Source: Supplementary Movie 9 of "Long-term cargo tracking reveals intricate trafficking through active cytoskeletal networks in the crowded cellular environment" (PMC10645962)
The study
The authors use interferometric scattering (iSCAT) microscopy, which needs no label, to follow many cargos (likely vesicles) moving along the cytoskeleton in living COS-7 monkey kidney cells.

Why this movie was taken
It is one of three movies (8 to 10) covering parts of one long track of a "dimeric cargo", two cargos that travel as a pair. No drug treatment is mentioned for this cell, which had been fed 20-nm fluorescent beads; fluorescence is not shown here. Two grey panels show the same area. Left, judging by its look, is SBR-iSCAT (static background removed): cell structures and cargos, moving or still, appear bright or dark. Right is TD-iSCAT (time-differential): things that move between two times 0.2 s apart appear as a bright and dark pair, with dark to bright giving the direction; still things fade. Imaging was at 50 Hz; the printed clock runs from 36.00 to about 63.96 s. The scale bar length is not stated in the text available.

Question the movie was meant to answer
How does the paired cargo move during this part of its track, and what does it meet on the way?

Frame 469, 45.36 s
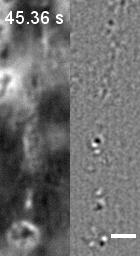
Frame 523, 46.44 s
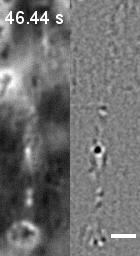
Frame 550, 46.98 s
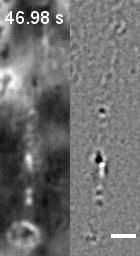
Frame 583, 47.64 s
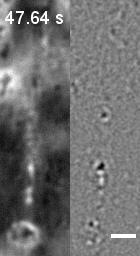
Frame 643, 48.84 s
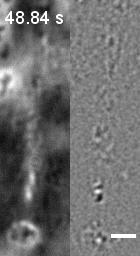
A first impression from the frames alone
The two cargos mostly take turns moving: one runs while the other is held. Seen: the opposing material starts at about 45.2 s, and the pair's differential signal fades by 45.9 s. The opposing cargo runs until about 48.4 s while the pair is nearly still, apart from a short nudge near 46.6 s. The pair then moves strongly from about 48.2 s as the opposing cargo stops. After a shared quiet period, the opposing cargo moves alone (about 52.3-53.5 s), and then the pair moves alone (about 54.4-57.0 s). The first exchange happens while a clear gap still separates them, so steric contact cannot explain it. Known: several cargos can share one microtubule, and motor forces can bend or slide it. Inference: the two may be coupled through a shared filament or a thin tether, so that tension made by one stalls the other. With so few switches, chance is a real alternative.

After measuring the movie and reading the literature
Two meeting cargos only seem to take turns
Two cell cargos heading towards each other look as if they alternate, but in this one meeting their timing is no more exclusive than chance; the pair does slow unusually as the other arrives, which contact could explain.

Cause first: it cannot be tested here. Filaments are not labelled, and there is 1 encounter in 1 cell.

A pair of cargos leaves a ring-shaped body and meets a cargo coming the other way. The first reader saw turn-taking and suggested tension through a shared filament or tether.

The listed runs are real, and both panels agree. The opposing cargo runs at 45.2-48.5 s and 52.2-53.5 s; the pair runs until about 46 s, in a burst at 46.5-47 s, at 48.1-50.3 s, and in reverse at 54.3-56.9 s.

Strict exclusivity is not there. While the opponent runs, the pair slows to 1-3 px/s but is not held. Speeds are weakly anticorrelated (r=-0.28, shift p=0.23); running overlaps for 2.0 s against 2.8 s expected (p=0.22). One of 12 overlap settings reached p=0.024. Synthetic perfect alternation is detected; weak coupling could be missed.

Contact is not excluded as the first reader thought. The opponent has a long leading tail. Its front is 0.7 µm from the pair at 45.5 s, 0.2 µm at 46.9 s, and merged by 47.6 s. So the main stall, at 47-48 s, falls at or near contact. The opponent then sits beside the pair, slips past with about 0.25 µm sideways offset, and stays while the pair returns to the ring. Identity through the merger is inferred from shape.

Some results go against a wholly ordinary reading. Slowing as deep as during the opponent's run fills only 1-12% of comparable windows in Movies 8 and 10, from few independent windows, and it begins before contact. In a second opposing pass, in Movie 10, the pair was again slow (1.2 against 6.1 px/s). But it had slowed before that opponent came near, and both later ran together. Slowing linked to an encounter is plausible; alternation is not shown.

The paper reports this meeting as a head-on collision and plots only the pair; another dimer is shown waiting for crossing cargos. The nearest outside result is PMC5482975: 21 of 26 vesicles became passive on meeting another, and 23 of 26 passed off-axis. Purified motors alone also give pauses and reversals (PMC10662051). What is left as new is a null test of alternation.

My verdict: stop-and-go motion plus contact hindrance, about 78%; coincidence, about 13%; filament or tether coupling, about 8%.

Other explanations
1) Tension through a shared filament or thin tether, about 8%. For: first slowdown at a distance, unusual depth of slowing. Against: no significant anticorrelation; the pair advances in a burst at 46.5-47 s as the opponent accelerates; its sideways shift during the opponent's run is under 1 px, a weak test; filaments not imaged.
2) Coincidence of two independent stop-and-go cargos, about 13%. For: p about 0.2 for alternation; a dip to 1.6 px/s at 43.0-43.5 s before any opponent. Against: slowing this deep occupies 1-12% of comparable windows; joint arrest at contact, then reversal.
3) Display or processing artefact, about 1%. Against: both panels agree, no repeated frames.
4) Identity swap after 53.6 s, about 10% and a separate question. For: signals merge. Against: the dim head-and-tail object stays right at y=191 while the brighter left one goes down. A swap would remove the last 'turn'.

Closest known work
PMC5482975 (opened), nearest: vesicle-vesicle encounters in cells; 21/26 tracked vesicles became passive on meeting another, mean closest distance 249 nm, 23/26 moved past with off-axis motion; one pair stopped 17.3 s, then passed. Same: arrest near contact, then sideways passing. Differs: labelled 3D tracking, no claim of alternation.
PMC10662051 (opened): purified dynein and kinesin-3 vesicles run, pause and reverse without regulators. Differs: in vitro, no meeting of cargos.
PMC10645962 (source, opened): this same encounter, called a head-on collision.
Not opened, abstract openings only: PMC12937800 (pauses as motor-driven states), PMC13015778 (co-migration with moving microtubules).
Left as new: only that the opposing cargo can be tracked here and the alternation tested, with a null result.

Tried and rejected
Strict alternation by speed and TD activity against shifted tracks: not significant; synthetic control detected. Filament bending as a sideways shift: under 1 px. TD energy near 52-55.5 s is contaminated by overlapping windows.
Base rate went partly against my first reading that the pauses are ordinary: such slow windows are rare in other movies. Several slow stretches in Movie 10 are also poor 'no opponent' controls: at 88-94 s another cargo was leaving the far side of the ring, and near 124 s another opposing track was close, so I no longer use them as such.
Second opposing pass, Movie 10, 119.2-121.2 s: pair 1.17 px/s against 6.1 in the free run. This resembles the claim, but the pair was already at 1.3 px/s from 118.4 s, before the opponent came near, and both ran together from 121.2 s.
Literature searches for filament-coupled opposing cargos found no match; titles and abstracts only.

